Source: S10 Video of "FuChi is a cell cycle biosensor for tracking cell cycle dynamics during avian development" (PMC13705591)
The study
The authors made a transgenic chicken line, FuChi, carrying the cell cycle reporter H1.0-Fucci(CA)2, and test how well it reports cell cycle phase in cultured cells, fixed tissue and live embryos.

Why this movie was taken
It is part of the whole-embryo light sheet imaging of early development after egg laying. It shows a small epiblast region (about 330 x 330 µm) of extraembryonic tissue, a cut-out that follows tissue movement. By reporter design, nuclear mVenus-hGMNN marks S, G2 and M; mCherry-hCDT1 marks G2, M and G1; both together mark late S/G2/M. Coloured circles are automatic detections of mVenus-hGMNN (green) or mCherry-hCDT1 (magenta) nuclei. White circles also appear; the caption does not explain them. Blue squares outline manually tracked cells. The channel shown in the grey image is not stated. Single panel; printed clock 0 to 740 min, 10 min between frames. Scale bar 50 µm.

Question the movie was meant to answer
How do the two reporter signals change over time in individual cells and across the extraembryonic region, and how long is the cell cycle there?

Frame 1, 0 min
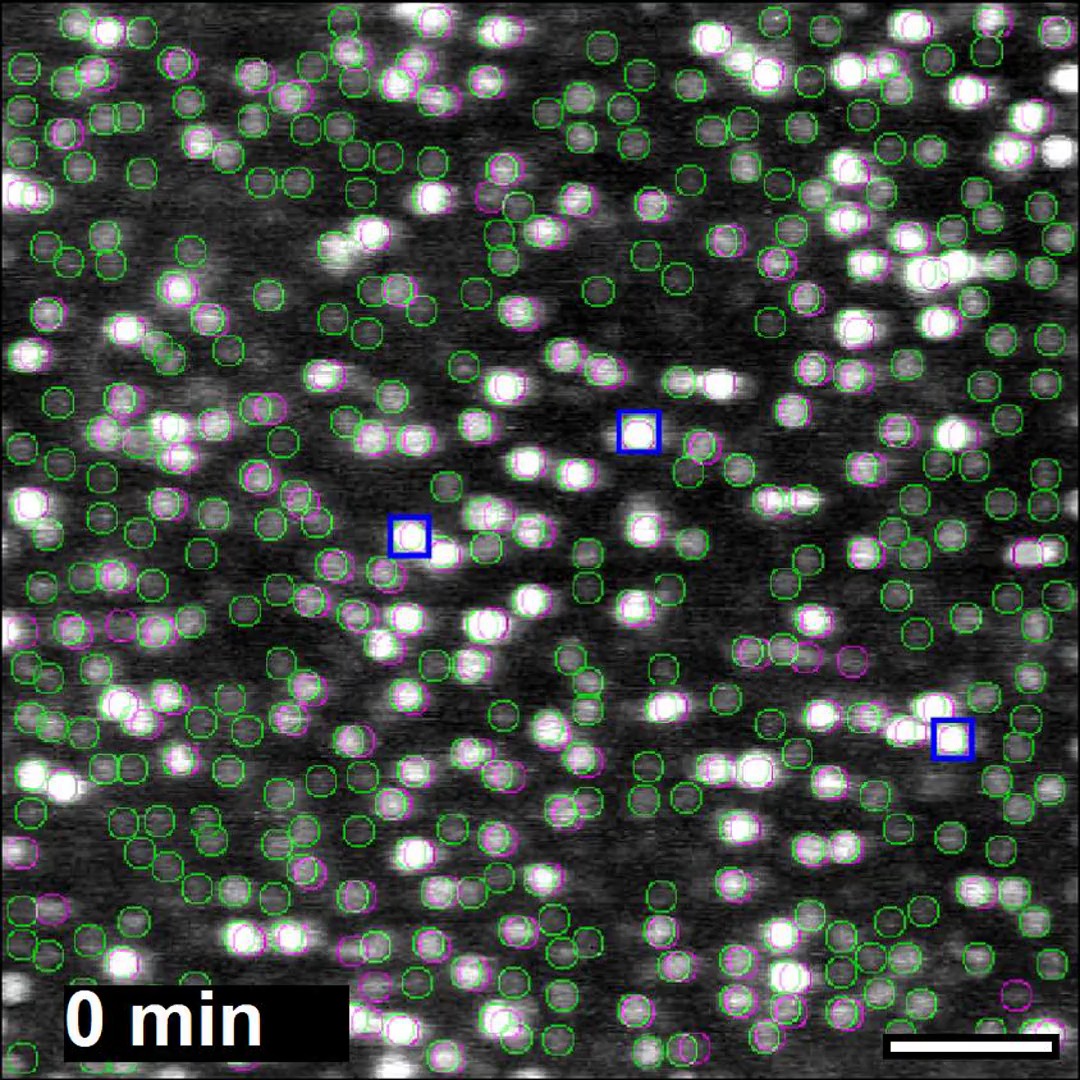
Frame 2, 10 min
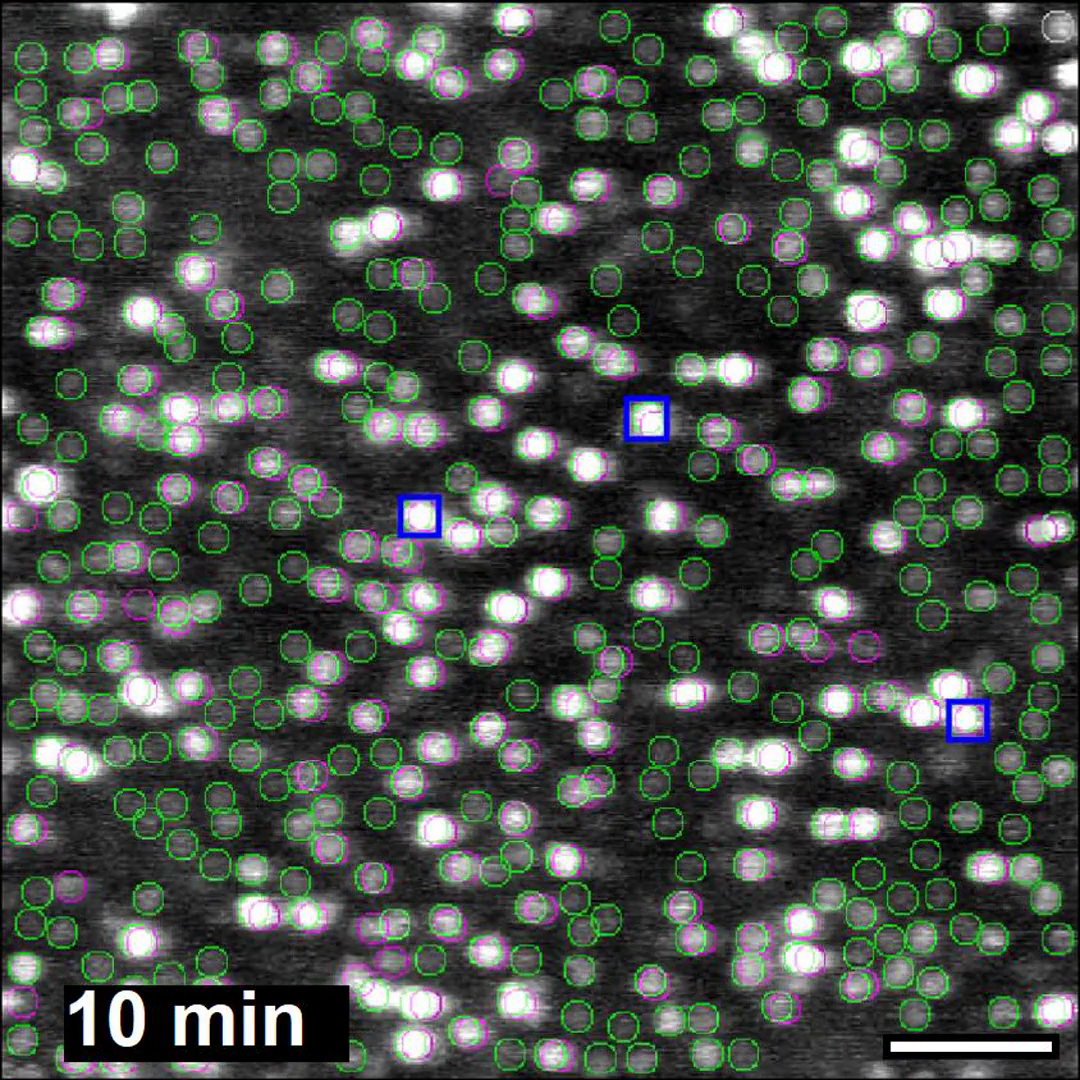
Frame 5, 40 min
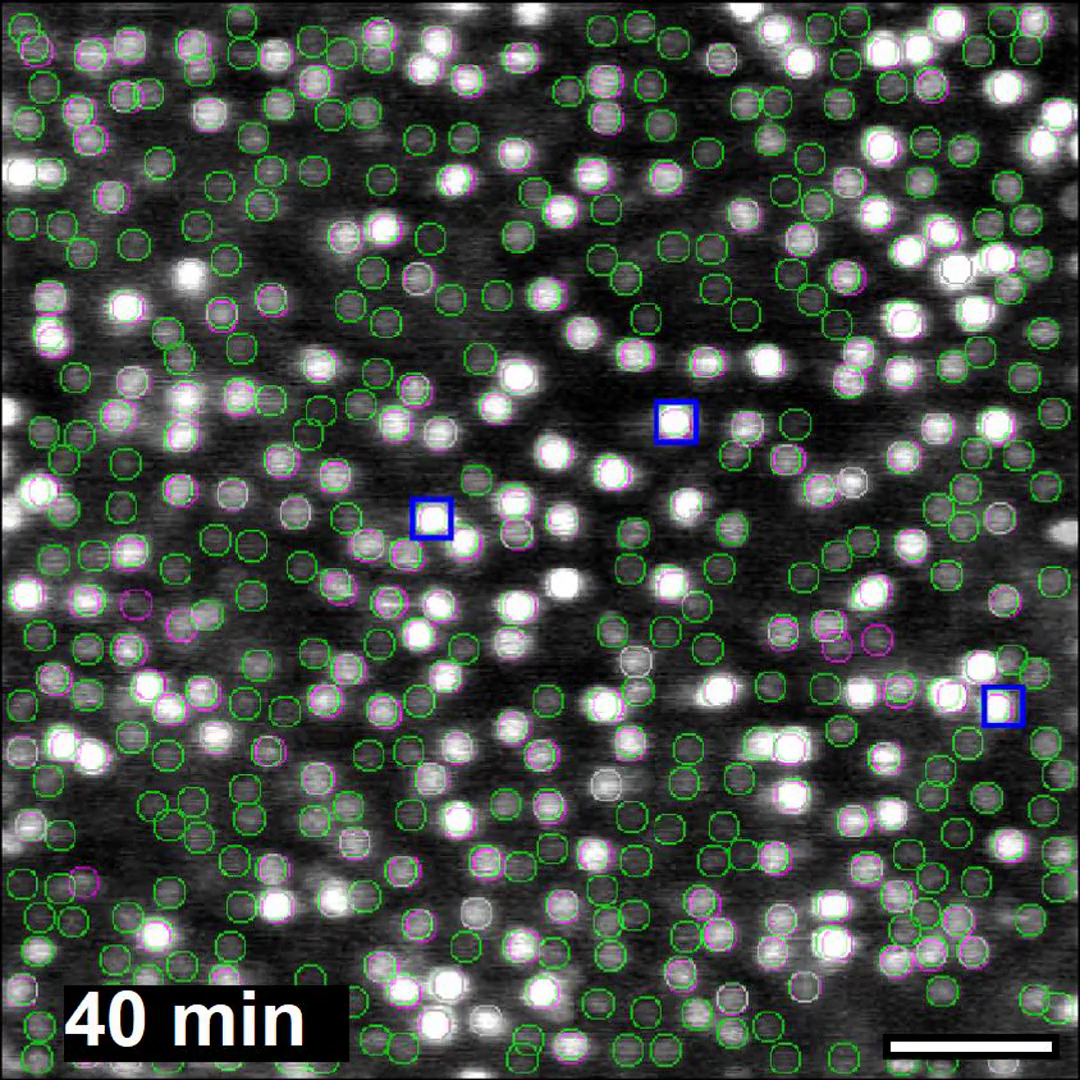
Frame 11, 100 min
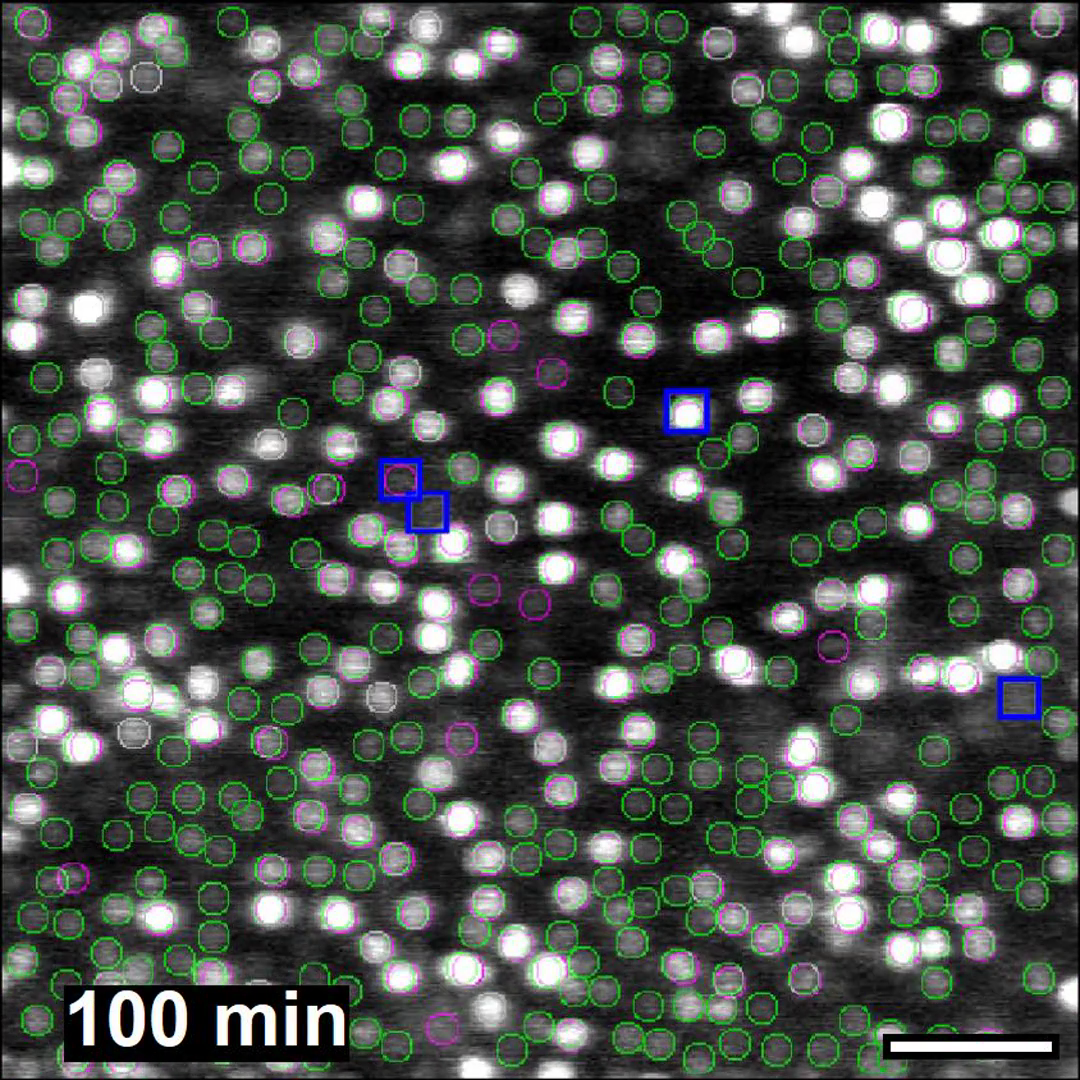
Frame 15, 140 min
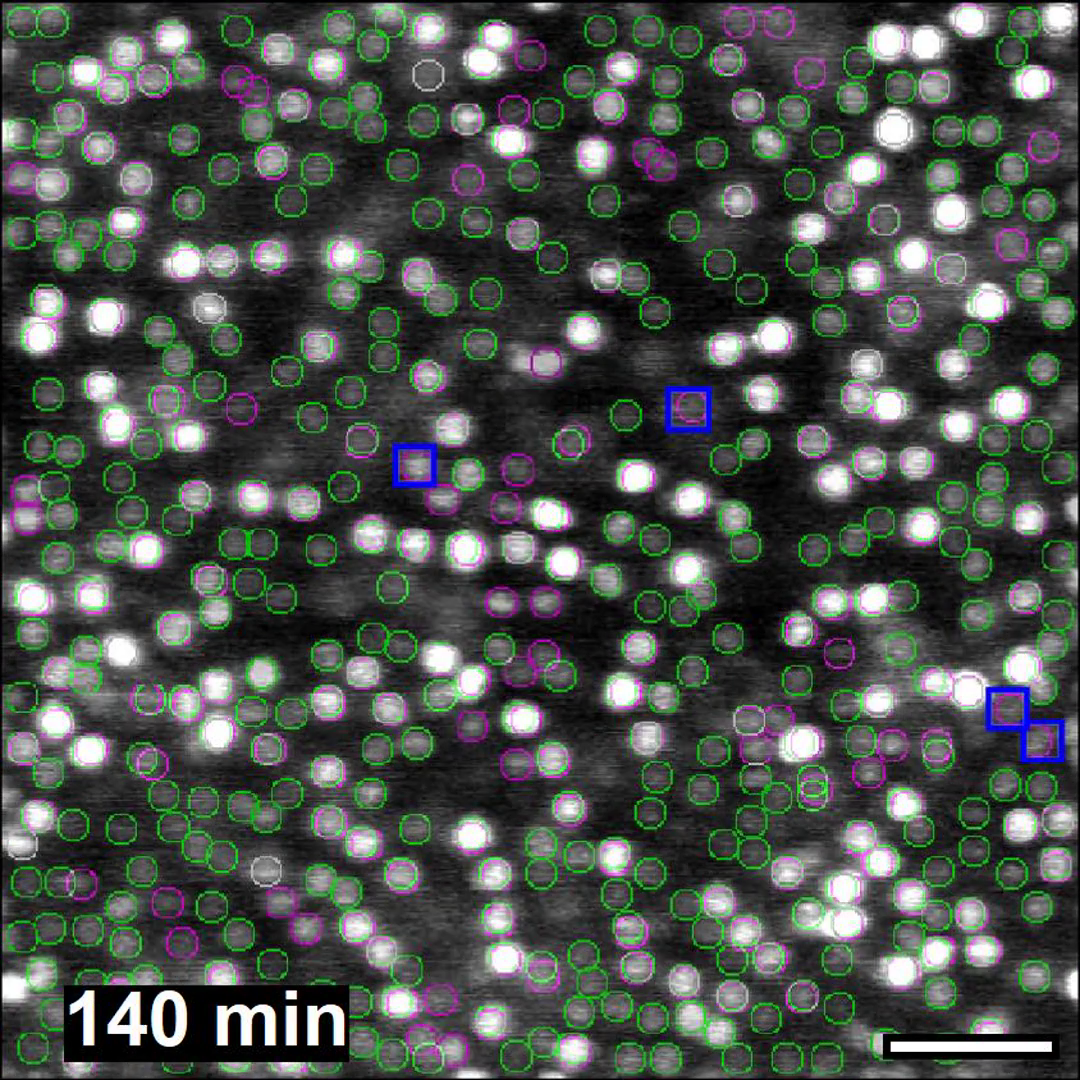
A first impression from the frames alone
Almost no G1 cells at the start, then a rapid filling of G1. Frames: mCherry-only nuclei number about ten at 0 min and well over 200 by 280 min, while mVenus-only nuclei fall. Tracked daughters later spend about a quarter of their cycle in G1, so a steady asynchronous population should have shown many G1 cells at the start. Inference: the sheet begins in a shared S/G2-biased state and is released from it. Many cells are in S, so a pure G2 arrest does not explain it. Weak early mCherry in G1 nuclei, or poorer mCherry detection at the start, remains possible.

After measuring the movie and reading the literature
Laid eggs restart with almost no G1 cells
In a stored chicken embryo just after warming, few surface cells carry the G1 colour signature, and about half do some four hours later after a loose wave of divisions; the source paper already plots and explains this.

When a hen's egg is stored cool, the embryo pauses as a flat sheet of cells. This movie follows one patch of that sheet after warming. Two things could not be tested: the DNA content of the cells at the start, and an embryo that was never stored. What follows is about reporter signals only.

The observation holds. Nuclei with mCherry only, the G1 signature, were 16 of 393 (4%) at 0 min, 25 of 401 (6%) at 100 min and 263 of 518 (51%) at 280 min. Changing detection settings gives 3-11% at the start and 49-54% later. All three tracked starting cells divided at 80-130 min and their daughters then turned on mCherry. The loss of 127 mVenus-positive nuclei predicts about 254 daughters, and 247 more G1-type nuclei appeared.

The rise repeats in the second region, S9 (28 of 384 to 165 of 352), and in a separate two-colour series, S7 (8% to 39%).

Some results go the other way. Dim spots without rings are commoner at the start (83 against 35); if all were G1, the share would still be only about 21%. In S9 the division balance is poor: 173 mVenus-positive nuclei lost but only 137 G1-type gained. In S7 the loosest colour cut gives 27% to 43%. So the rise is firm, while the exact starting share is less so. More than half of the starting nuclei in S10 carry mVenus alone, so a pure G2 arrest does not fit.

The source paper already says this. S6A Fig plots the same curves, and the text describes cells moving from S through G2 and mitosis to G1 'in a partially synchronised manner' in four experiments, linking it to diapause after cool storage. Eggs were kept at 16 C and warmed for one hour. The nearest independent paper opened, PMC9033001, found a late-cycle arrest in chick embryos stored at 12 C. Nothing in the finding is left as new, and storage as the cause stays an inference.

A side result: by image matching S10 is the central square of S8 and S9 the marginal one, and their counts fit the opposite S6A panel titles. The captions are probably swapped, so this patch is likely embryonic. S10 shows three starting cells where the legend gives four, and Fig 7 could not be opened to confirm.

Overall: real, sensibly interpreted, and already in the paper.

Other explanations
1. Weak or missed mCherry in G1 nuclei at the start. Against: mCherry is ringed in 149 double nuclei at 0 min; even all dim un-ringed blobs give only about 21% G1; tracked divisions and balance fit. For: 83 against 35 dim un-ringed blobs; S7 mean mCherry doubles (35 -> 70) while mVenus is flat, which more G1 cells would also give. About 6% as main cause, 20% as a minor part.
2. Pure G2 arrest. Against: 228 of 393 ringed nuclei (58%) are mVenus-only at 0 min. Under 5%.
3. Channel offset at the start. It splits doubles and so adds false mCherry-only cells (9.7% at 12 px, 4% at 16 px), the opposite of the finding. About 1%.
4. Focus or region change. Against: cut-outs match S8 at frames 1, 20 and 60, and S7 shows the rise over most of the epiblast. About 2%.
5. Phase bias already present at laying, not made by storage: cannot be separated here; about 25% as a contributor.

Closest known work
PMC13705591 (source; opened): same observation, same explanation, plotted. Nothing in the finding is left as new.
PMC9033001 (opened, passages): nearest independent paper. Chick blastoderms stored at 12 C pass S and arrest at G2/M-prophase through WEE1, by BrdU and phospho-H3; at 18 C cycling continues slowly. Same: diapause holds cells late in the cycle. Differs: fixed embryos stored 7-28 d, no live release into G1.
PMC9993608 (opened, passages): proliferation arrest in diapause, reversed on incubation; IRF1 overexpression arrests cultured cells in S. Differs: no live phase tracking.
PMC6842169 (not opened; abstract opening only): Fucci imaging of diapause entry and exit in killifish.
PMC9800875 and PMC8981843 (not opened): gene expression in stored chick embryos.
The source's ref 44 was not identified.

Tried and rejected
Two first ring detectors were rejected for false magenta centres between crowded rings; greedy ring explanation fixed most of this. My earlier statement that S7 is threshold-independent was too wide: it holds for intensity threshold but not colour ratio. Blue-pixel counts were tried for timing divisions but are too noisy because missing boxes and later divisions mix; frames were inspected instead. An extraembryonic-only reading was rejected. Fig 7 could not be opened.

